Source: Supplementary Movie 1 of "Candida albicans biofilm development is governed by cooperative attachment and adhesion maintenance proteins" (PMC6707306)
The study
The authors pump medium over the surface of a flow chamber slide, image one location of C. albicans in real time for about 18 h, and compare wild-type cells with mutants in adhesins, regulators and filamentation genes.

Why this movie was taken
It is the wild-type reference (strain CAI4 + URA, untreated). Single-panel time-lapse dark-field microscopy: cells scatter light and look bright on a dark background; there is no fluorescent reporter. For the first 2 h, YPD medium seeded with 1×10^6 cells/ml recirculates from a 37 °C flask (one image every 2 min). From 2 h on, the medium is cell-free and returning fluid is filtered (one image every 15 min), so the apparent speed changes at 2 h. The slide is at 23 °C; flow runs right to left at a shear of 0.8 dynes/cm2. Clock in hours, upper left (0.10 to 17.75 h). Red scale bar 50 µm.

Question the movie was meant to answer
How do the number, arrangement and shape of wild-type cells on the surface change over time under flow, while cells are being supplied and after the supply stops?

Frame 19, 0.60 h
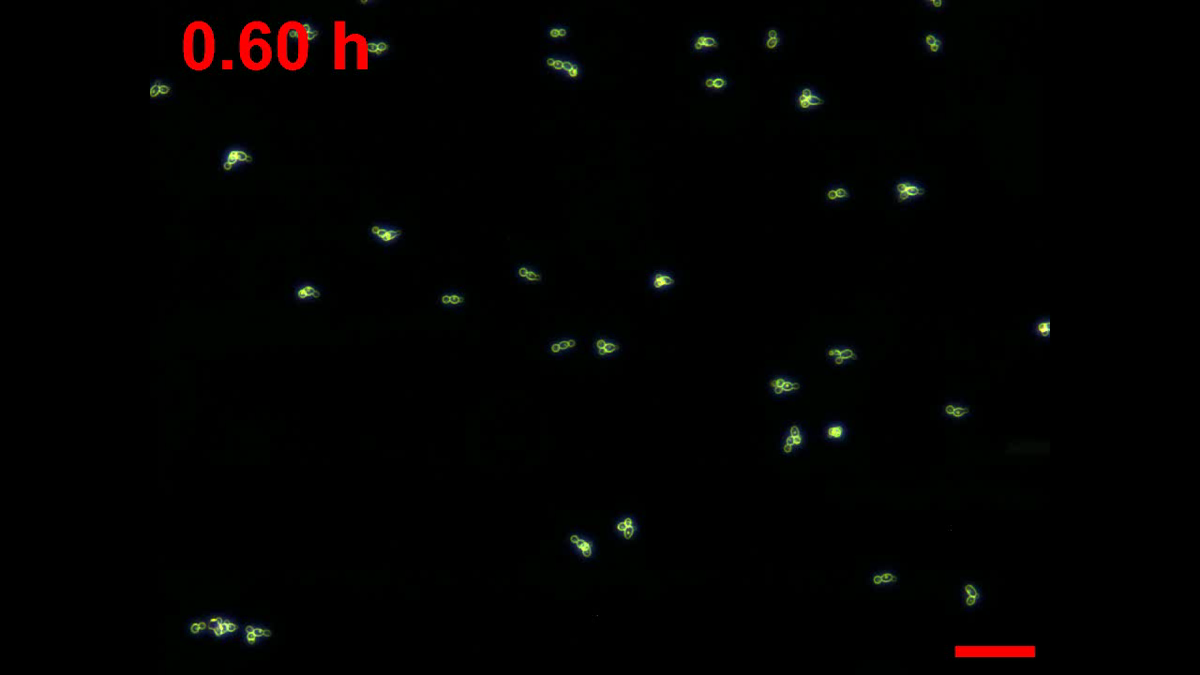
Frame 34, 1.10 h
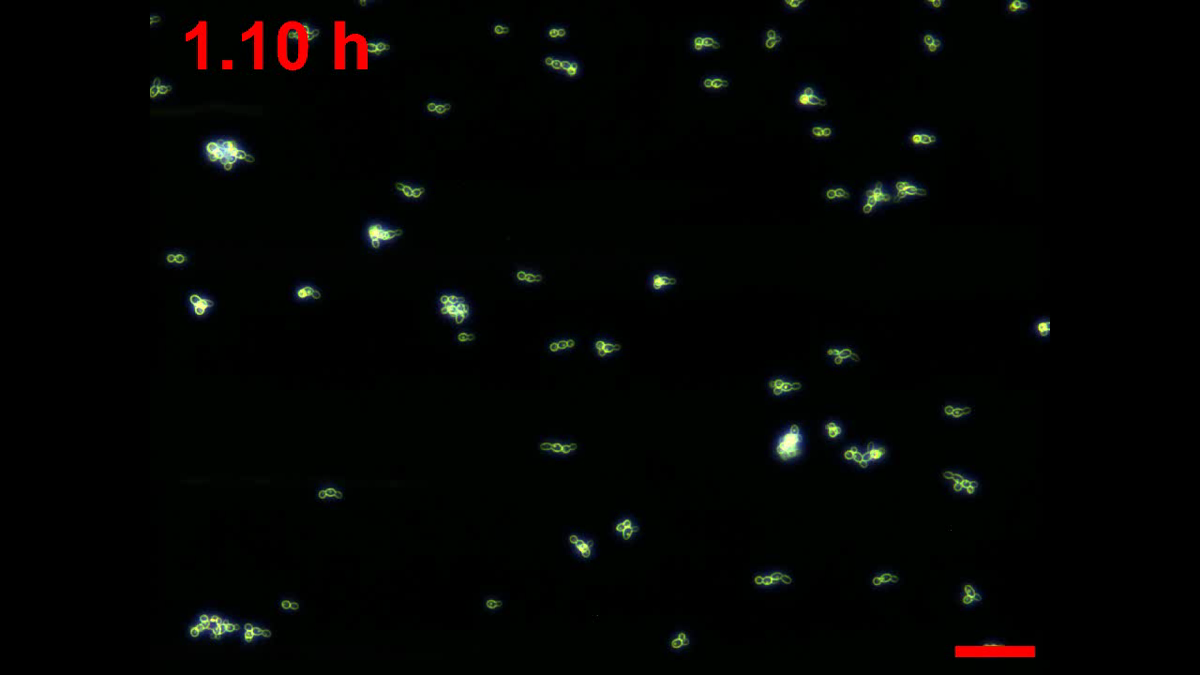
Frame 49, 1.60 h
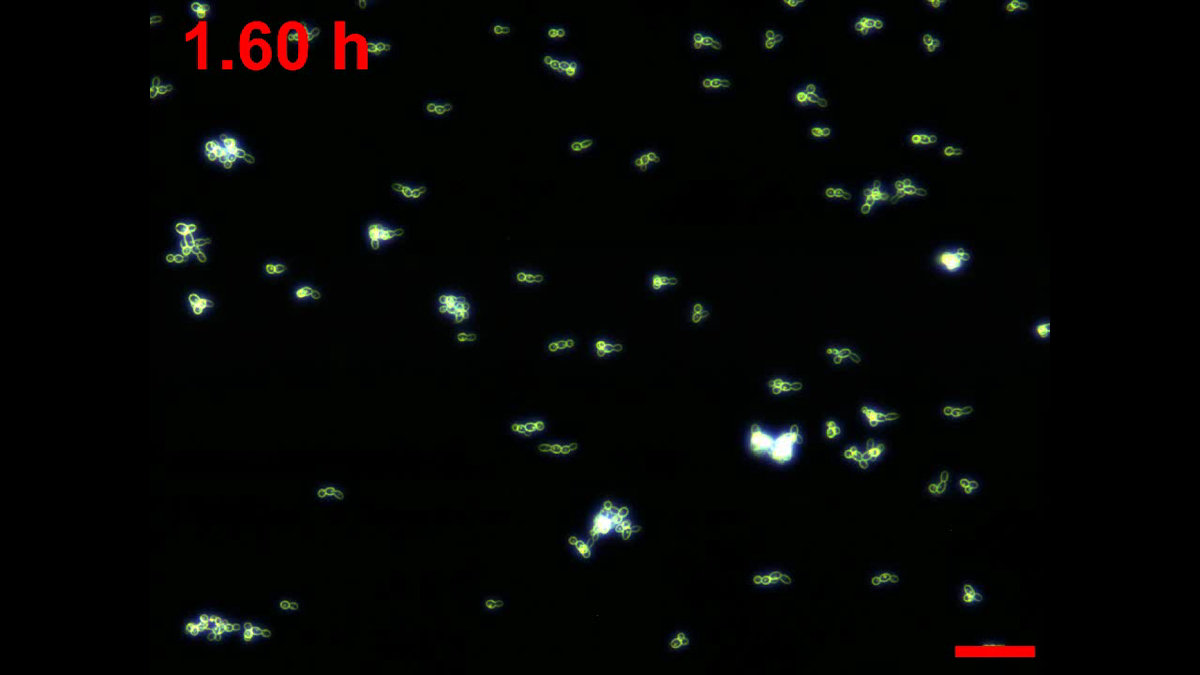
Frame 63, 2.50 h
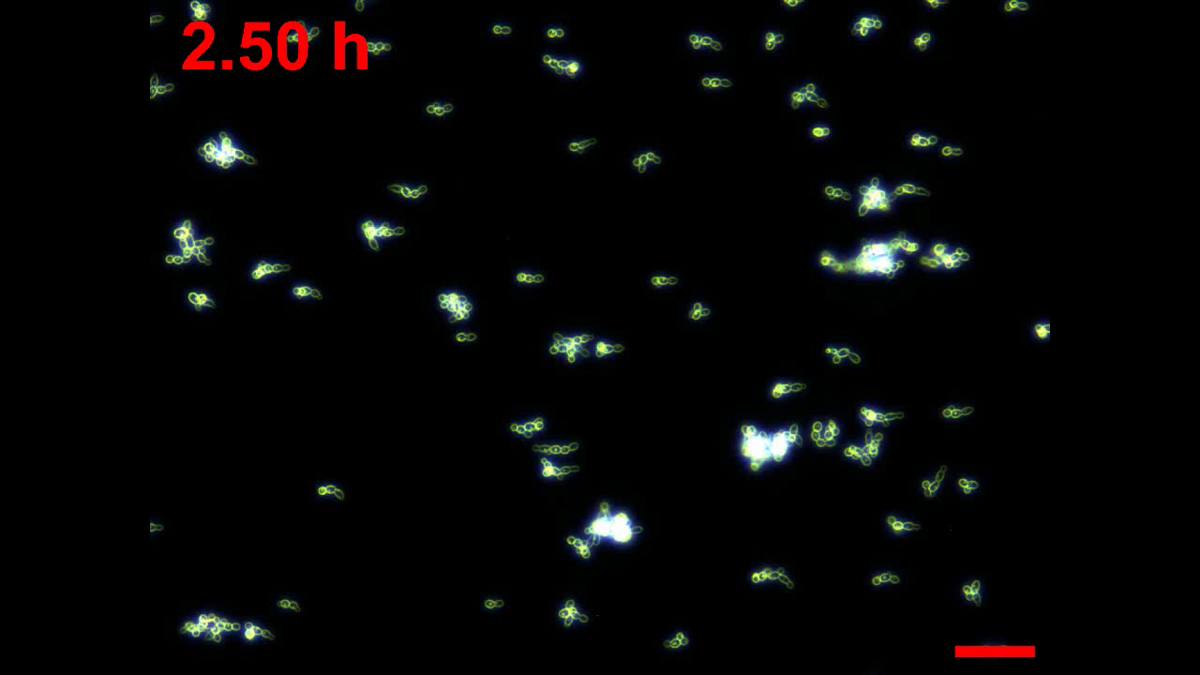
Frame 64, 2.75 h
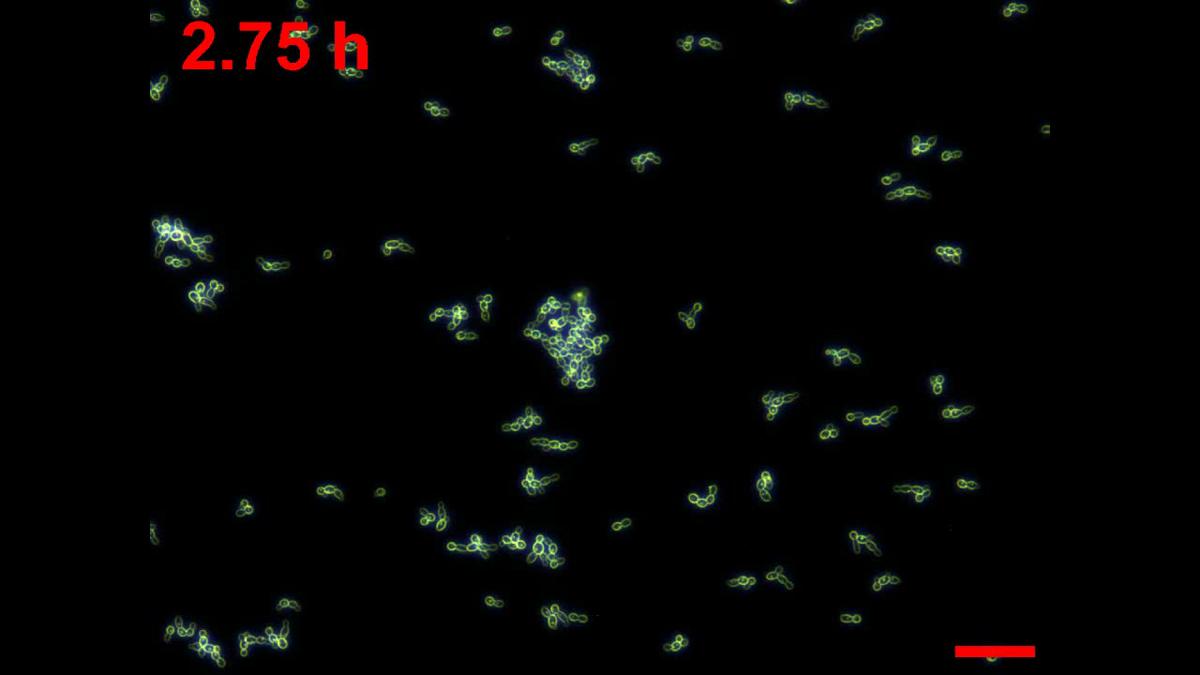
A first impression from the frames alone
Anchored yeast repeatedly extend new buds from their upstream end, against the flow. Seen: several resident groups that keep their place gain a new outgrowth on the upstream side by about 0.8-1.1 h. By 2.50 h many daughters there are longer, and few form downstream. A passive, hinged daughter should trail downstream, so the bias needs an explanation. Inference: the free pole of a cell anchored at its downstream side may face upstream, bud-site choice may follow the anchored pole, or the cell may sense drag. Budding from a defined pole is established for yeast, but a flow-set direction is not given in the background. The earlier notes already flagged this; the new step would be to test it as cell polarity under shear.

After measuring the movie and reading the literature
Newly landed yeast put out buds facing upstream
In one wild-type movie of Candida cells sticking to a slide under flow, 32 of 36 growing cells or small groups extended their first outgrowth into the current, possibly because each hangs from its budding end; outgrowths after about 4 hours showed no such preference.

The decisive tests, reversed or stopped flow and a view of the contact point, were not filmed. The direction of growth is therefore measured here; its cause is not.

A bud dragged by moving fluid should trail downstream. In this wild-type movie the opposite is seen. Of 36 attached cells or small groups that grew during the two-hour attachment phase, 32 extended upstream. In 26 randomly mirrored crops I scored 16 upstream, 1 downstream, 5 both or unclear and 4 without growth. The Fig. 1 arrow points opposite to the movie legends, so I checked: loose cells move left 30 times and right 3, and a streamer extends left. Right is upstream.

Of the scored outgrowths, 7 upstream and 1 downstream were already visible when the cell was first seen; 9 more appeared later, all upstream. The simplest common cause is that the cell is held near its budding end and the mother swings downstream, like a boat at anchor. That is inference.

Other movies, one per strain, are mixed. Cells lacking Als1 and Als3 repeat the bias strongly (29:1; automated 21 of 21). Cells lacking Efg1 attach abundantly without it (11:14; 25 of 55). Rapamycin (6:0; 6 of 7) and hyr1 (5:1; 2 of 3) agree but are few. The ywp1 movie is inconsistent: 11:4 by eye, yet 18:24 in frames 40-60. The gene contrasts are leads only.

Three results limit the explanation. First, in als1/3 the mother stays still while the tip advances about 7 px, so the tip is not a fixed anchor. Second, buds appearing after landing require a pole that is sticky before any bud shows, or else flow sensing. Third, loss of wrongly facing cells within the two-minute gap is invisible. Sensing predicts that later buds also face upstream. After a weak excess at 2.75-4 h (31:17, p=0.06), main gave 11:13 and 16:23, and als1/3 10:10 and 13:14. The upstream pole is then often occupied, so sensing is weakened, not excluded.

The source text, captions, Fig. 1, Fig. 6 and movie legends I examined do not describe orientation; Figs 2-5 were not opened as images. The kind of result is known: germ tubes adhering to plasma-coated catheters point against flow, dependent on Als3 (PMC7595616). What remains new is narrower: ordinary first buds do it on an uncoated slide, it fades in later outgrowths, and it is present in one als1/3 movie but not in one efg1 movie. A cut-off sentence in PMC5715965 could narrow this further.

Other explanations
1. The cell senses flow or drag and chooses its bud site, about 15%. For: buds first seen after landing were upstream in 9 of 9 (main) and 8 of 9 (als1/3). Against: outgrowths already upstream at first sight, and no bias in later windows under continuing flow. That is not a clean test, because the upstream pole is then often occupied.
2. Selective loss of cells that land with the bud downstream, about 10%. For: loss within the 2-min gap is invisible. Against: the bias is present at first appearance; in main only 3 of 51 new objects lasted under 10 frames.
3. Floating cells already travel bud-upstream, about 7%. For: PMC7595616 reports a mild tendency for floating 30-min germ tubes. Against: nearly random at 60 min there. Floating cells here are streaks, so not measured.
4. Reader's version, cell anchored at its downstream side with the free pole upstream: unlikely by mechanics (inference), since drag should carry the free part downstream of a single anchor; a broadly stuck cell is not excluded.
5. Artefact (drift, mirrored movie, passively trailing buds), under 3%: loose cells in main move left 30:3 and the efg1 movie shows no bias with the same measurement. In als1/3 (3:2) and hyr1 (7:2) too few cells moved to confirm direction well; there I rely on the legend.

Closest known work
Nearest: PMC7595616 (opened at matched passages), Virulence 2020. Adherent 30- and 60-min germinated C. albicans on plasma-coated catheter polyurethane have germ tubes pointing against flow, read as anchoring through the germ tube, especially its tip; orientation is lost in als3 null. It credits the reasoning to Wilson and Hube (its ref. 47), which my search did not find. Same: upstream direction and anchoring logic. Left as new: yeast and pseudohyphal buds; outgrowths first seen after landing; an uncoated slide in YPD; loss of bias in later outgrowths; bias in an als1/3 movie but not in an efg1 movie.
PMC5715965 (opened at matched passages): earlier paper with the same kind of flow system. A sentence on how most hyphae "grew" (WT at 37 C and hog1) was cut off in the output; it may report a growth direction, which would reduce the novelty.
PMC6787227 and PMC6274349 (titles and openings only): bacterial twitching and filament alignment in flow, distant analogues.

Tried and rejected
- Bounding-box edge shifts: common leftward creep of about 2-5 px made edges ambiguous; replaced by alignment to the first frame.
- First-frame mask skewness as a polarity score: weak (main 35/48 positive, median 0.07; efg1 also 61/99), so not used.
- Tip as fixed anchor, mother pushed downstream as the tube grows: not met in als1/3.
- First growth-phase run returned nothing; rerun in lighter form. Its als1/3 20-40 window found no objects.
- ywp1: 11:4 by eye, 14/19 automated, 17:11 in frames 20-40, 18:24 in 40-60; no claim made. efg1 leans slightly downstream in 40-60 (28:41, p=0.15), not significant.
- hyr1 and rapamycin: too few cells for a claim.

